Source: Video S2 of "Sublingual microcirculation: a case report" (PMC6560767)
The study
The authors film the small blood vessels under the tongue at the bedside with a handheld video microscope (CytoCam, incident dark field imaging) in a 58-year-old woman in intensive care after bowel surgery, and ask what such recordings can add to standard circulatory and laboratory monitoring. Flow is scored offline from the videos, including a microvascular flow index, vessel density and the proportion of perfused vessels.

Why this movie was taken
It is the comparison recording for the patient's video. It shows the sublingual region of a member of the study team, recorded non-invasively through the mucosa with the probe tip placed in the sublingual fold. Single greyscale panel; no dye or fluorescent marker is described. In this type of imaging, blood-filled vessels look dark against brighter tissue because haemoglobin absorbs the light. There are 100 frames; the frame interval and scale are not given, and no clock or scale bar is visible in the frames supplied.

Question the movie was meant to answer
How does blood move through the sublingual vessels of this person, in which vessels is flow visible, and is it continuous, intermittent or absent?

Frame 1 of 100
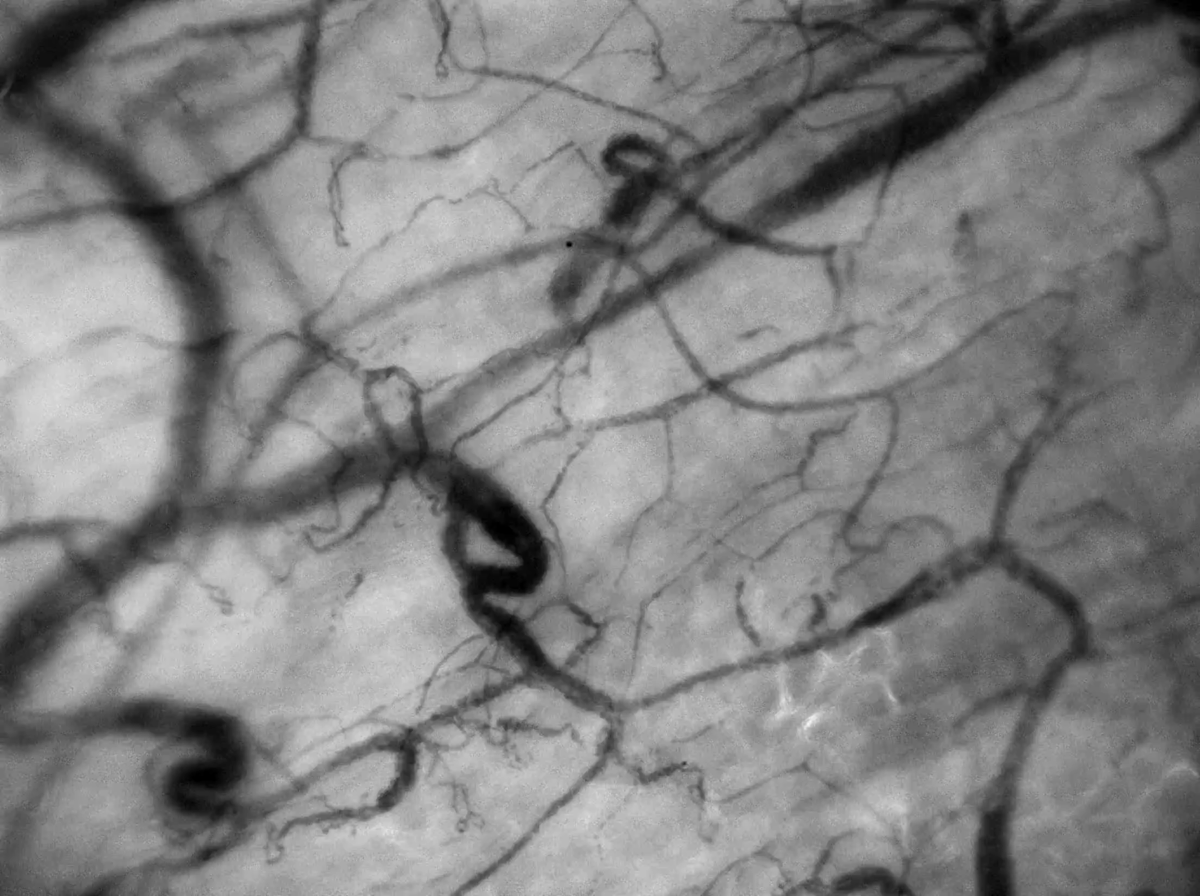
This is the microvascular bed beneath the tongue's thin mucosa, where arterioles feed capillaries that deliver oxygen, and venules collect the blood and drain it. Haemoglobin supplies the contrast, so each dark line is the red-cell column inside a vessel. The walls and plasma are essentially invisible, and a capillary empty of red cells would vanish. Normally, arteriolar tone and the arterial-to-venous pressure difference set the flow. Red cells squeeze through capillaries nearly in single file, leaving plasma gaps that make their motion traceable, while in wider vessels they merge into a dense stream.

In this team member, the bed is well filled with red cells. Broad trunks, probably collecting venules, join beneath a mesh of fine, winding capillaries and small hairpin loops, and their softer edges place several of them deeper. The darkest segments are coiled vessels, probably because blood lies thick or overlaps itself along the light path. Some capillaries look beaded or broken, which fits spaced red cells but also vessels dipping out of focus.

Filling is not flow: a stalled vessel could look just as dark. The coming frames must show whether red cells and plasma gaps advance, and whether they do so continuously, intermittently or not at all, particularly in the capillaries.

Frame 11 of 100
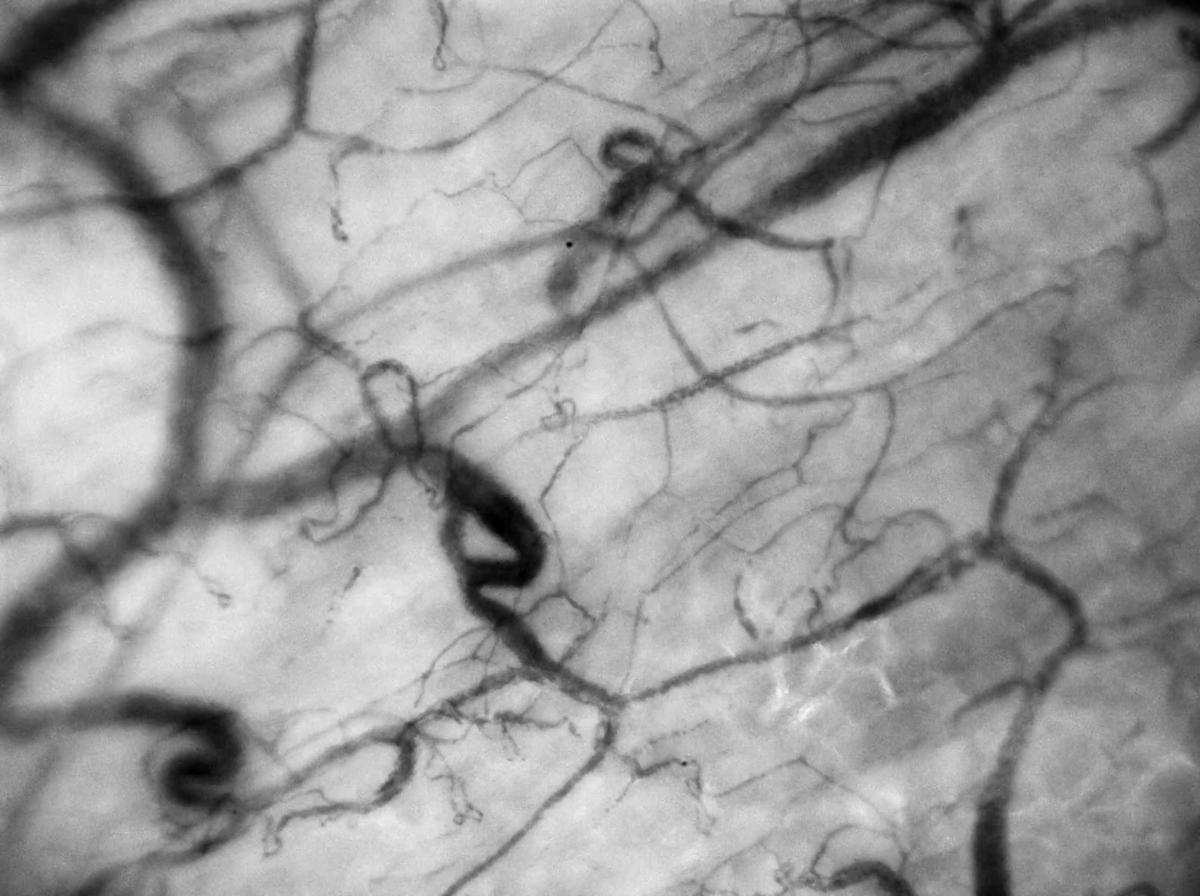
Red cells are moving in both broad and fine vessels. In the upper trunk, the dense, granular column slides slowly toward the trunk fork, by roughly one trunk width. The fine vessels crossing over it stay put, so this is flow rather than tissue drift.

The small vessels change faster. The long, slender vessel above the coiled vessel near the upper trunk starts as an almost continuous dark column, then breaks into dark stretches and pale gaps, and ends thinner. The hairpin loop beside the large central coil does the reverse: its granular, interrupted outline becomes more evenly filled. Nearby vessels stay sharp, so focus alone is an unlikely cause. This supports the earlier idea that at least some beading is spaced red cells, with plasma between them.

Such uneven filling probably arises where branch points share out red cells unequally, as they do in branching channels in vitro (PMC6941945), without any need for vessels to open or close. The trunk near its fork and the broad trunk joining it hold a merged, blurred column, so their flow cannot be judged here, and a paler capillary need not be a stopped one.

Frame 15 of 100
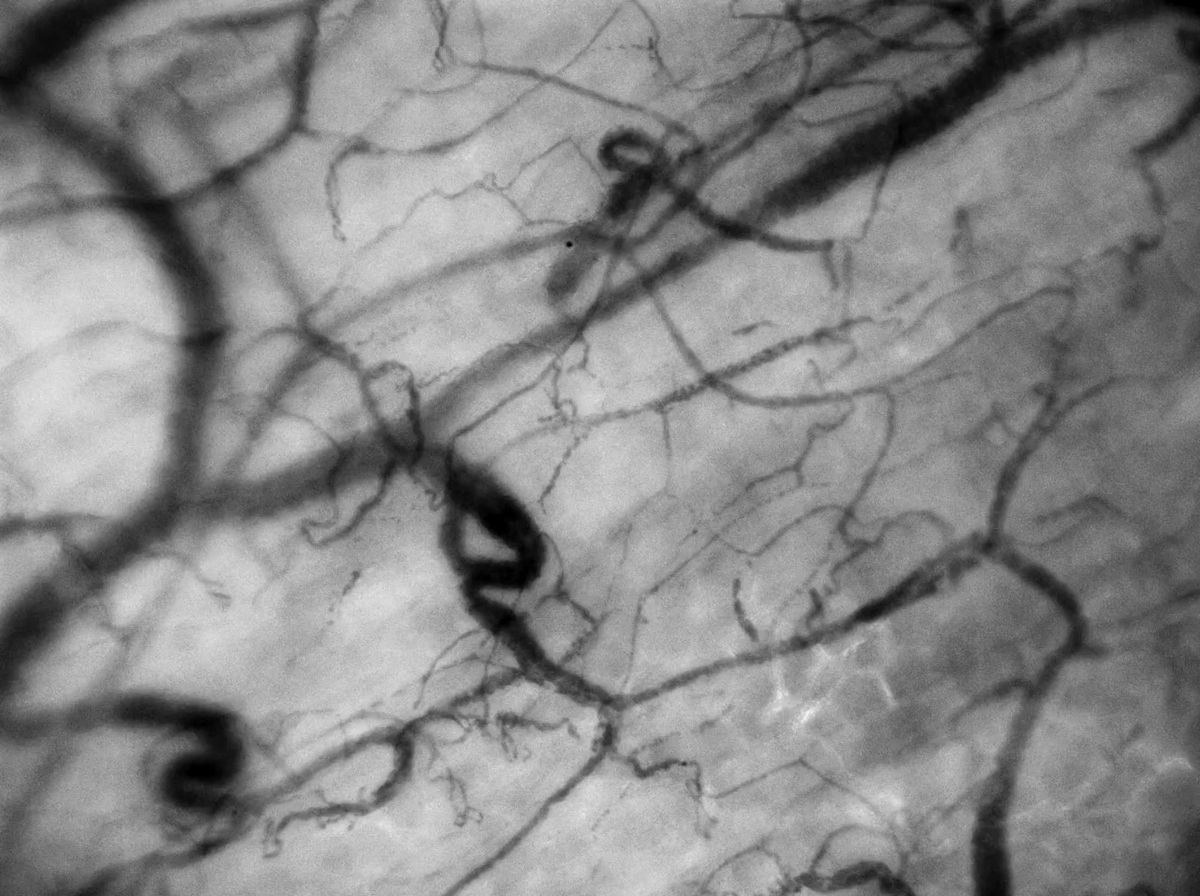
Red cells keep passing through the small vessels, but their packing varies from moment to moment. The hairpin loop beside the central coil loses its even filling. Its crown pales, while a dense dark segment appears low in the limb nearer the coil and begins to climb, which fits flow up that limb toward the crown. Because this reverses its earlier filling, passing red-cell groups and plasma gaps explain it better than lasting opening or closure of the loop. The fine capillary just above the coil similarly breaks from a nearly continuous line into separate dots, probably single red cells or short trains.

Many of these changes appear together in the last frame, but image processing may have held back earlier detail, so I would not read this as a sudden surge. The short row of spots in the pale tissue beside the coil barely changes; it could be slow or stalled cells, or a vessel only partly in focus.

In the upper trunk the granular column still creeps toward the fork, but more slowly than before. Variable haematocrit is visible in the capillaries, and sluggish flow in this broad vessel, but no capillary clearly stops and restarts.

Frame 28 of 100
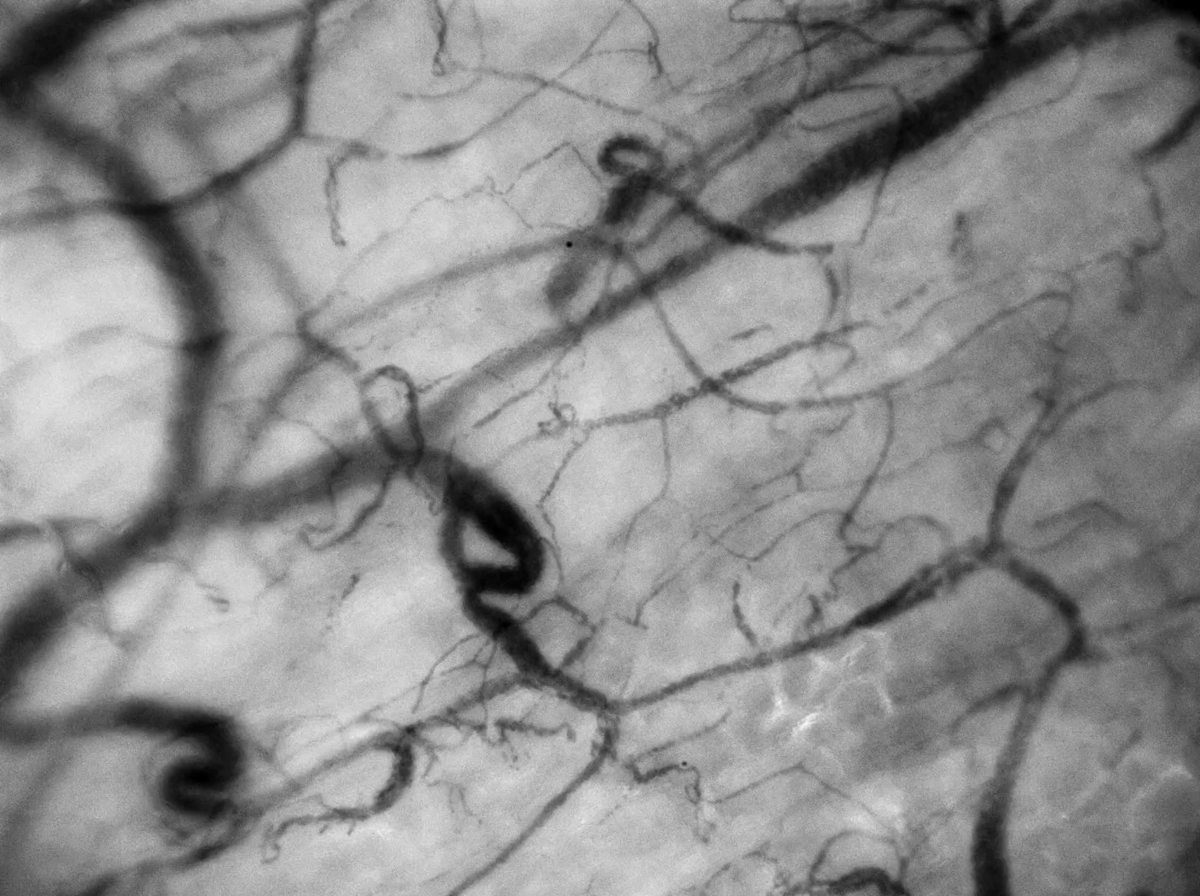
Red cells and plasma can now be followed along whole capillaries, which gives flow direction. In the fine capillary that crosses the trunk beside the hairpin loop's base, a pale plasma gap appears before the trunk, then at the crossing, then in the hooked part beyond. It finally slows in the wider limb returning to the loop's base. The same gap appears at each place in turn over about ten frames, so blood runs from the approaching capillary through the hook to the loop's base. The slowing probably reflects that limb's larger width.

Another gap passes along the small arch at the central coil's lower end, from the coil over the crown to the outer limb. In the curved segment beyond the upper coiled vessel, a gap enters at the far bend and travels toward that coil.

The hairpin loop regains a more even, granular column. The capillary from the central coil toward the upper trunk is cut to a short dark train in the last frame. These differing changes within one bed fit uneven red-cell sharing better than a general fall in perfusion.

The isolated spots stay in place, so stalled cells remain likely there. The upper trunk keeps creeping toward the fork.

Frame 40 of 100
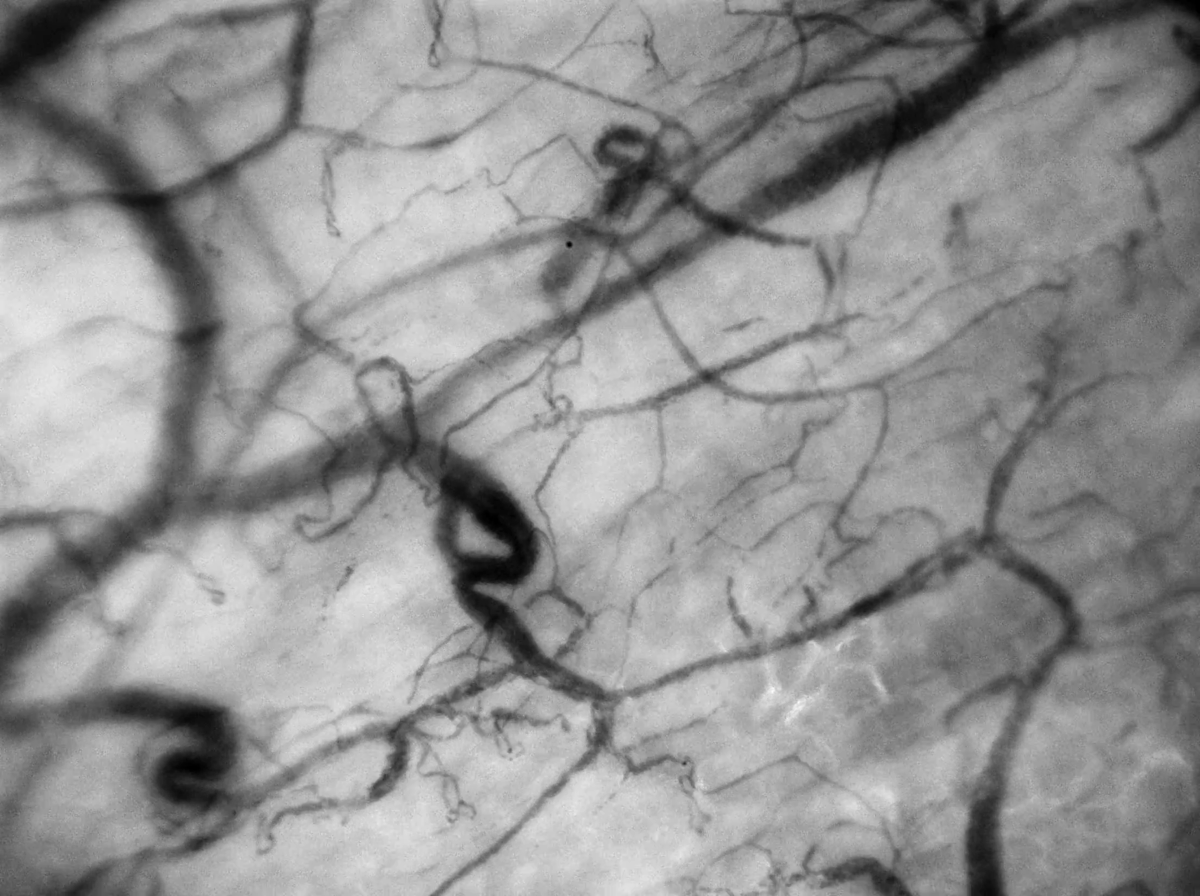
Blood in the upper trunk reverses. Its granular column, which had been creeping toward the fork, edges back the other way by about a quarter of a trunk width, pauses, and then moves toward the fork again. The capillaries crossing over it do not shift, so the blood itself changes direction. Changing or reversed flow in larger venules is treated as a sign of probe pressure in scoring such recordings (PMC4722634). Pressure from the probe is therefore a likely cause, although a brief change in venous pressure could act alike.

The capillaries keep flowing meanwhile. A second plasma gap runs through the approaching capillary, the hook and its wider limb, in the same direction as before. The curved segment beyond the upper coiled vessel pales at its far end because a new gap enters there. The capillary between the central coil and the upper trunk, cut to a short train before, holds a continuous column again from the next frame on, so that gap was brief. The long fine capillary above the upper coiled vessel also fills more evenly.

The hairpin loop holds red cells, with short gaps passing. The isolated spots do not move, which strengthens the case for stalled cells.

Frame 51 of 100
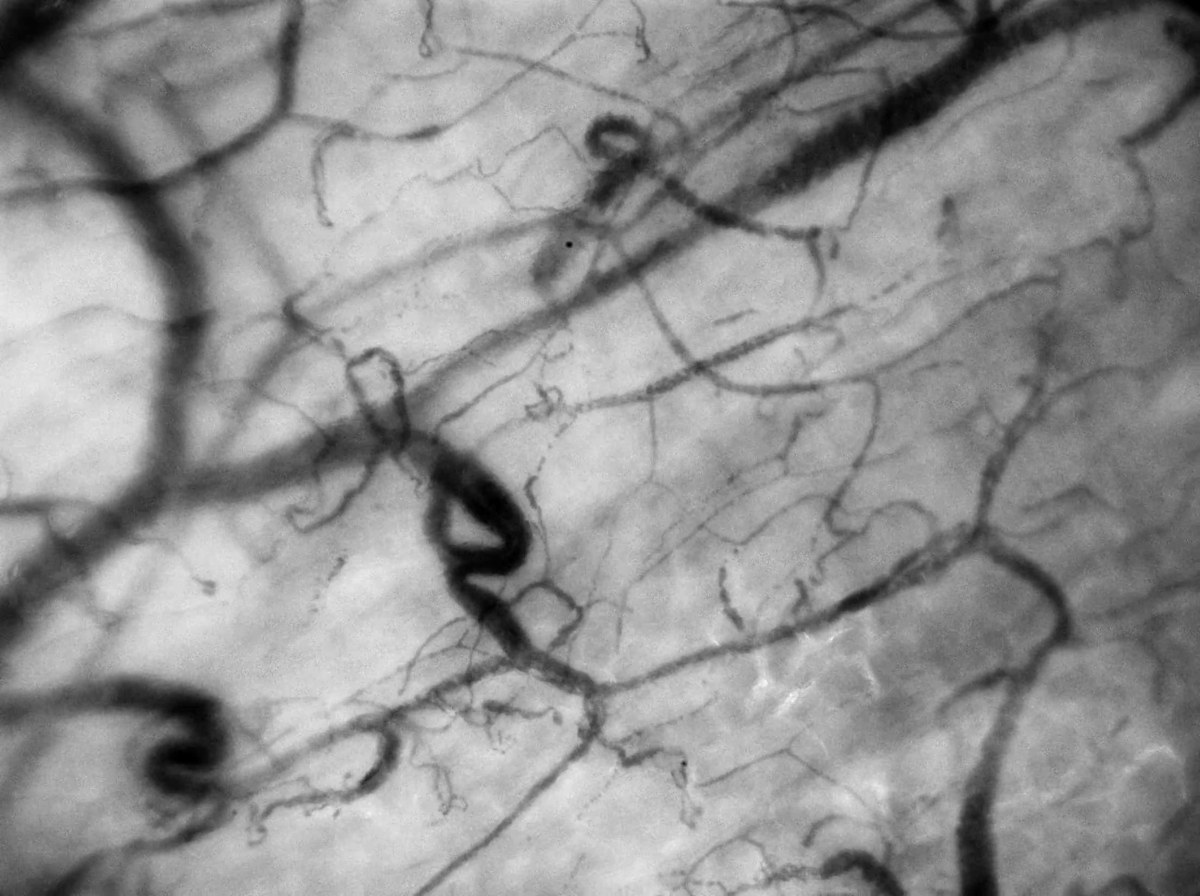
The upper trunk's blood first speeds up toward the fork, moving about one trunk width, and then almost stops over the last two frames. This starting and stopping in a broad vessel again suggests that outflow, rather than capillary supply, is being held up, probably by probe pressure.

The capillaries go on exchanging red cells and plasma. In the curved segment beyond the upper coiled vessel, the gap that had entered at the far bend travels on to the coil, leaving a continuous column until another gap follows. In the small arch at the central coil's lower end, a gap enters beside the coil, crosses the crown and fades in the outer limb, the same direction as before. The arched vessel near the lower coil also refills along its faded arch.

In the opposite direction, the capillary between the central coil and the upper trunk breaks up again into short trains with pale gaps, and the long fine capillary above the upper coiled vessel loses much of its far stretch. This repeated filling and thinning shows variable red-cell supply, not arrested plasma.

The hairpin loop keeps its cells in a beaded column. The isolated spots remain in place, the best candidate among fine vessels for very slow or absent flow.

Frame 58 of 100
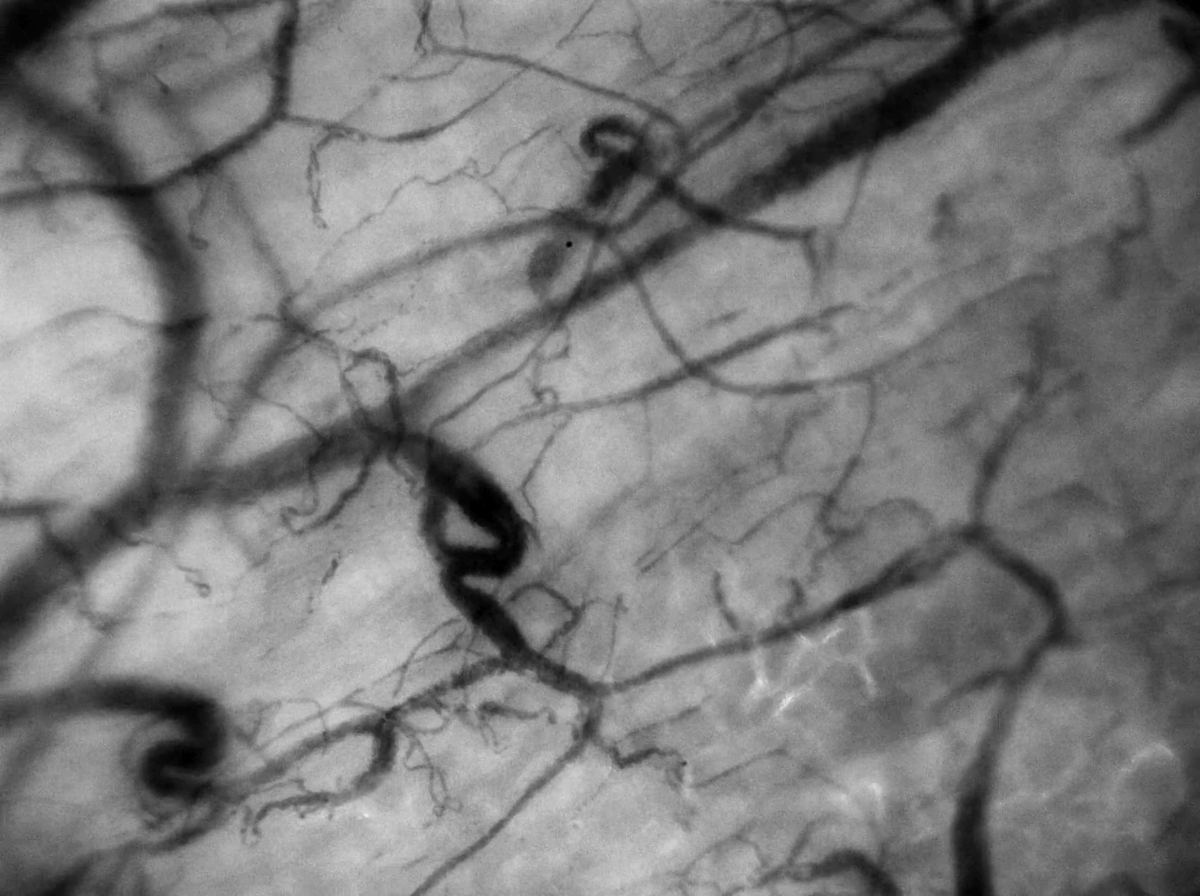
The upper trunk starts flowing again. Its granular column, almost at rest, moves off toward the fork and gains speed with each frame. The probe shifts over the tissue at about the same time, so eased pressure is a likely reason, though the coincidence does not prove it.

A plasma gap also shows the hairpin loop's direction. It lies at the base of the limb nearer the coil, then largely empties the crown in the next frame, then reaches the other limb, so blood climbs the near limb and returns by the far one. The loop refills behind it at once.

The capillary between the central coil and the upper trunk is broken into short trains at first, then regains a thin, nearly continuous column. The small tuft at its trunk end loses much of its dark, knotted filling.

The isolated streak and its trailing spots keep their places. They look darker in the last frame because the whole field darkens, so stalled cells remain the better reading.

Fine vessels on this side sharpen together while the far-side mesh fades, suggesting a focal shift, so the far-side loss should not be read as emptying.

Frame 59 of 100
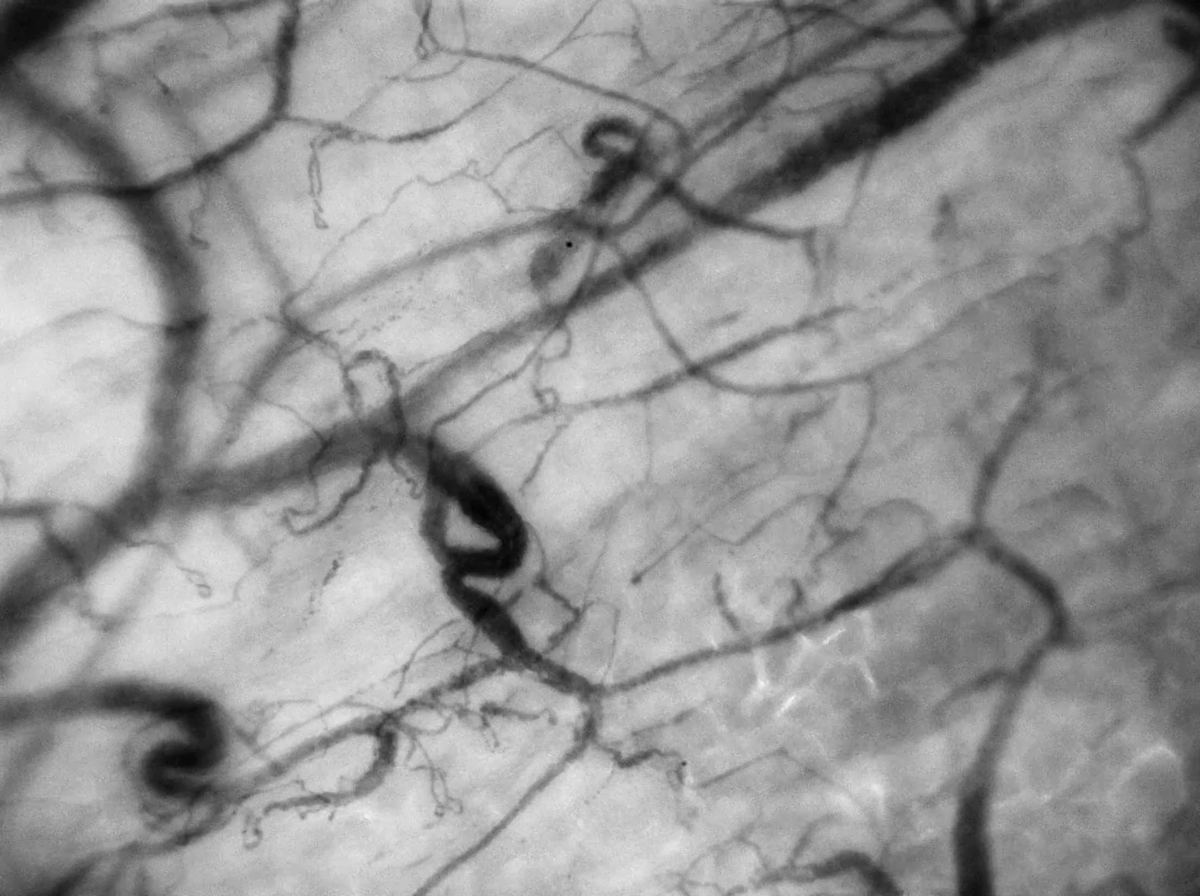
A plasma gap is crossing the small arch at the central coil's lower end. In the previous frame the stretch beside the coil was pale; now red cells have re-entered there and the pale gap lies in the rounded crown, with the outer limb still filled. This single step fits the direction already seen, from the coil side over the crown to the outer limb.

In the hairpin loop, the gap that had emptied the crown has passed into the limb farther from the coil, which is now faint and granular, while the crown and near limb hold cells again.

The isolated streak and spots stay exactly where they were, with only slight changes in clarity, so stalled cells remain the simplest explanation.

Across the far-side tissue, fine capillaries reappear together, including the one joining the vessel at the upper edge. That supports the earlier view that their fading was not emptying. The field brightens by about a fifth in this step, which probably adds to these differences, so they are no evidence of a general flow surge. In the upper trunk, the column is now moving toward the fork fast enough that its grains are hard to match between the two frames.

